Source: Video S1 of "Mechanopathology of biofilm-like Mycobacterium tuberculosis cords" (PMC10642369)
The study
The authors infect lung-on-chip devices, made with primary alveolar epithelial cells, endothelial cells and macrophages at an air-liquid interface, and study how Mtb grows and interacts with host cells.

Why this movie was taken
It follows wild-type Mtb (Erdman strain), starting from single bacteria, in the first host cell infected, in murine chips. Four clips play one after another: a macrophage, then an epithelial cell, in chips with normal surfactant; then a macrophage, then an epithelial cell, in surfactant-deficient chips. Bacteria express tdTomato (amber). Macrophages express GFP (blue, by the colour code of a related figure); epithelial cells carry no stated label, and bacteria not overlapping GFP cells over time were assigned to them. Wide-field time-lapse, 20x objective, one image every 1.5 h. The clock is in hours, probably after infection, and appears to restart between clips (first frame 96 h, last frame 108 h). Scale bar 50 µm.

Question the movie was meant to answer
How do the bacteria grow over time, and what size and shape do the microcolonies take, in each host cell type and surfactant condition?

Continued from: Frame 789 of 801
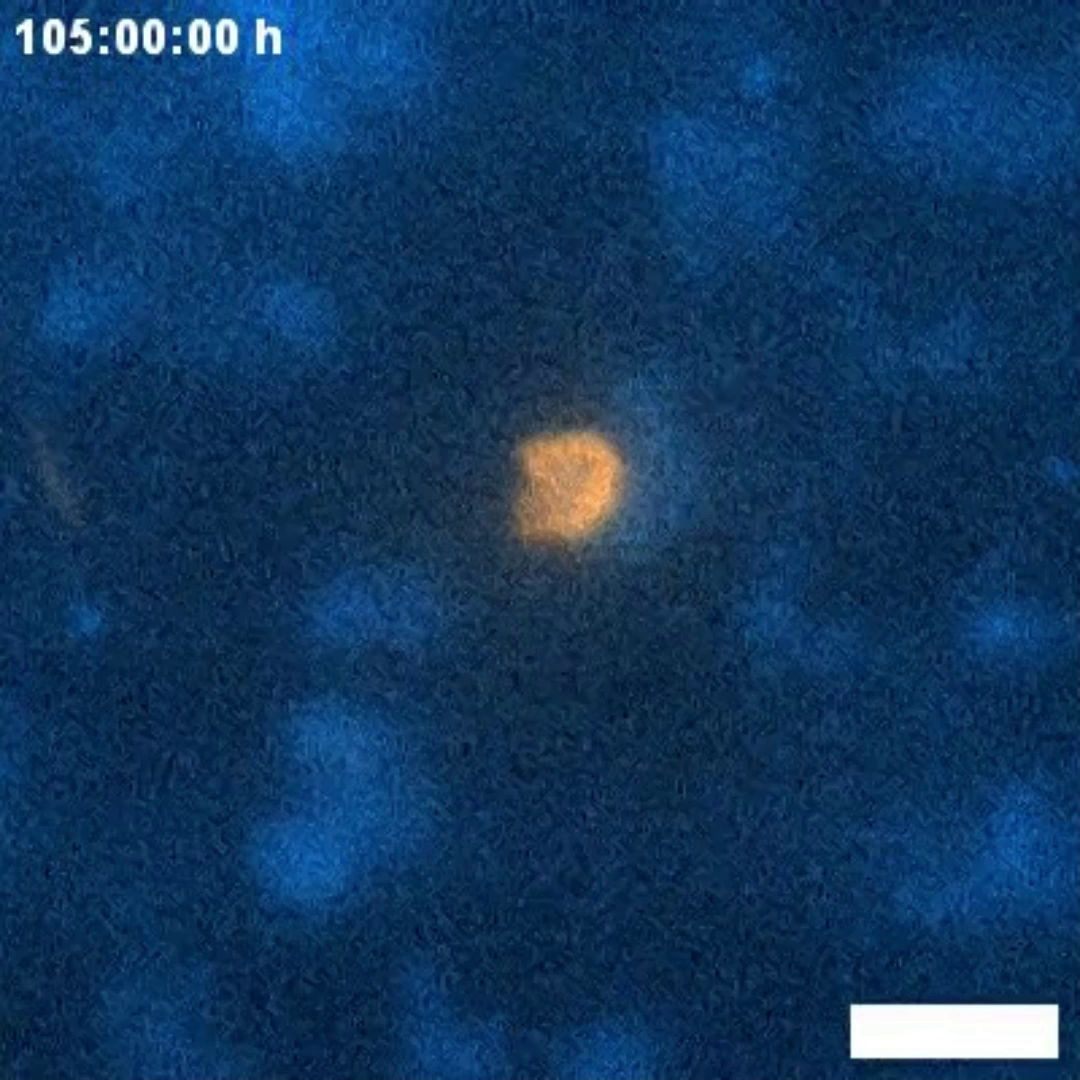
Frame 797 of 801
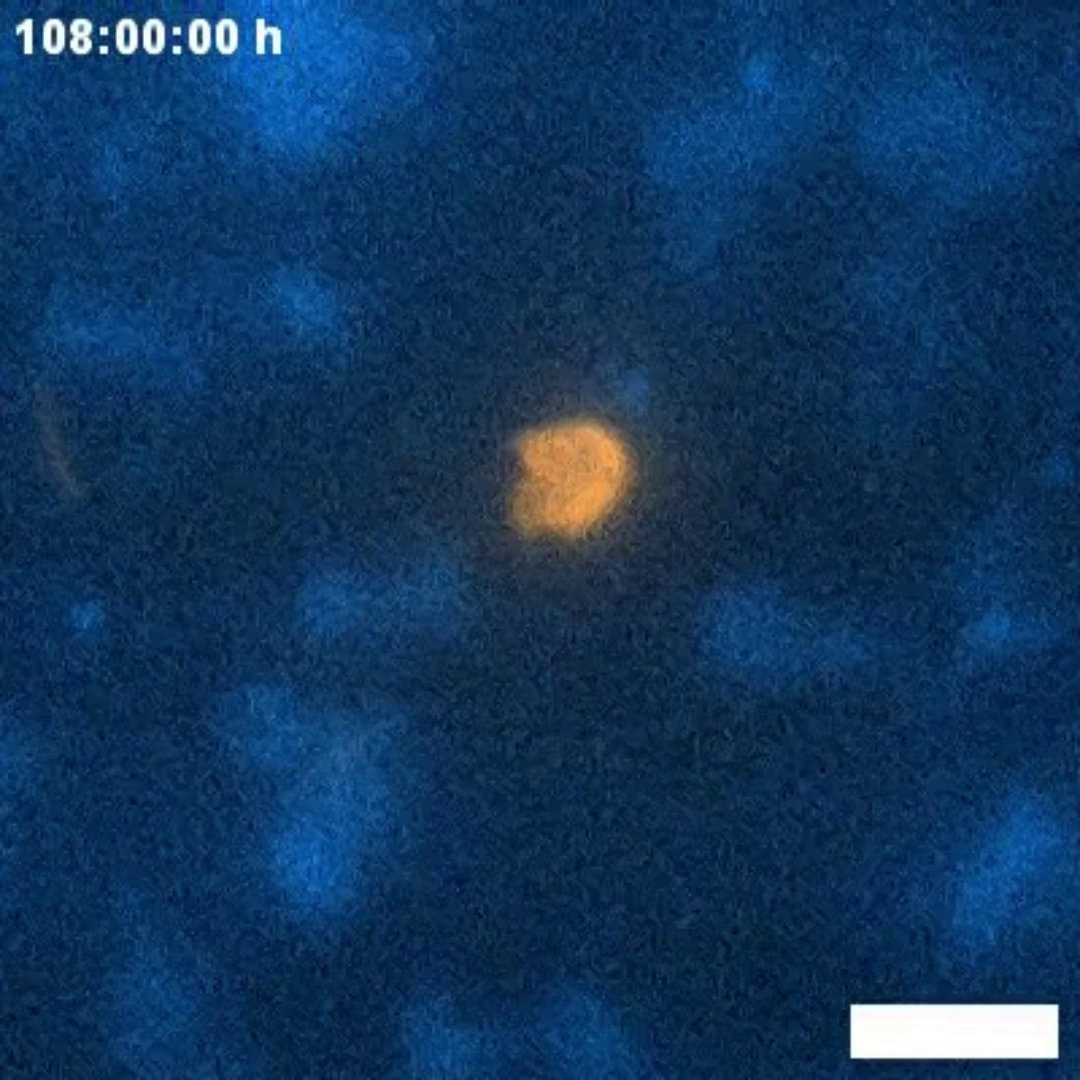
The bacteria remain one tightly curled, adherent microcolony as the macrophage GFP beside them disappears. At 106.5 h the GFP crescent overlaps the cord's convex half; at 108 h it is gone, leaving only the spot of about 8 µm that has lain beside the cord since 72 h. Other macrophages stay visible at similar blur, so retraction, departure or death is likelier than a large focus change. Death is plausible: a companion movie of this study is titled "contact-dependent death of macrophages by WT Mtb cords". The cord's persistence without this GFP favours a macrophage that only touched it, supporting an epithelial host, but a dying host macrophage that lost its GFP would look similar.

The tdTomato mass widens only slightly, to about 30 µm, as expected for 3 h, and keeps a notch, as a folded cord with its opening nearly closed would. The second cord shifts and curves without clear lengthening.

Across the movie, daughters stay together in every condition. The surfactant-deficient microcolonies end larger and more curled, consistent with faster growth, though unequal starting sizes and single examples leave this unproven.

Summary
Inhaled Mtb meets surfactant-coated epithelium and patrolling macrophages. In all four infections the bacteria replicate over tens of hours, and their daughters stay together as a cord, probably held by their waxy envelopes. With normal surfactant, the macrophage's tdTomato focus lengthens from about 9 to 30 µm (96–145.5 h), while the probable epithelial focus grows only from about 9 to 17 µm (54–121.5 h) and kinks into a chevron. Without normal surfactant, the macrophage's 12 µm rod curves around a GFP-positive body and becomes a closed ring about 55 µm around (72–108 h), by which time macrophage GFP no longer stands out there. The last microcolony, probably epithelial, starts as a hooked cord of about 22 µm and folds into a mass about 30 µm across (72–108 h). Its projected area rises roughly fourfold in the first 33 h. The macrophages meanwhile move, reshape and sometimes disappear. No dispersal from any cord is seen. Epithelial hosts are inferred from separation from GFP, so extracellular growth remains possible.

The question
Partly answered. Growth as cohesive cords is clear in both assigned host types and both surfactant conditions. With normal surfactant, cords are small, curved or kinked bundles (frames 203 and 461); with deficient surfactant they are larger and strongly curled: a ring (frame 629) and a folded, compact mass (frame 797). In macrophages over 36 h, length rose about 2.7-fold with normal surfactant and 4.5-fold without it, consistent with faster growth, although projected area, unreliable in the faint first clip, rose by similar factors. In the probable epithelial cells over 33 h, area rose about 1.8-fold with normal surfactant and fourfold without it, but starting sizes differ and a macrophage overlapped the last cord. Other lung-chip work found faster growth without surfactant in both cell types (PMC7735758). A host-type difference is not established: the slower epithelial growth here is opposite to the average reported there for normal surfactant. One followed microcolony per condition, blur and projection leave bacterial number and rates uncertain.

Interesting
1. The cord in the surfactant-deficient macrophage curves around a GFP-positive body and closes into a ring, after which that GFP no longer stands out (frames 575–629). It may wrap the nucleus or a vacuole, or follow the cell margin, and the macrophage may have died or left. The ring is clear; its cause is uncertain. Nuclear, membrane, phagosome and death markers with confocal stacks would distinguish these.

2. Macrophages come close to the probable epithelial cords, one partly overlapping the last cord, and then their GFP vanishes within 1.5 h (106.5–108 h, frames 419–423 and 793–797). The cords may be too large to engulf and may kill on contact, as a companion movie's title states and as other work shows for Mtb clumps taken up by macrophages (PMC5319838); departure is equally possible in these frames. Confidence is low to moderate. A death dye, cell tracking and uninfected regions as controls would test this.

3. The normal-surfactant epithelial bundle grows slowly throughout, about 1.5-fold in length in its first 33 h and 1.25-fold in the next 34.5 h (frames 269–461), and a fainter spot nearby never grows. Both may belong to the slow or non-growing fraction seen with normal surfactant on such chips (PMC7735758), or blur and sideways packing may hide growth. Confidence is low to moderate. Volumetric imaging with a replication reporter would separate these.

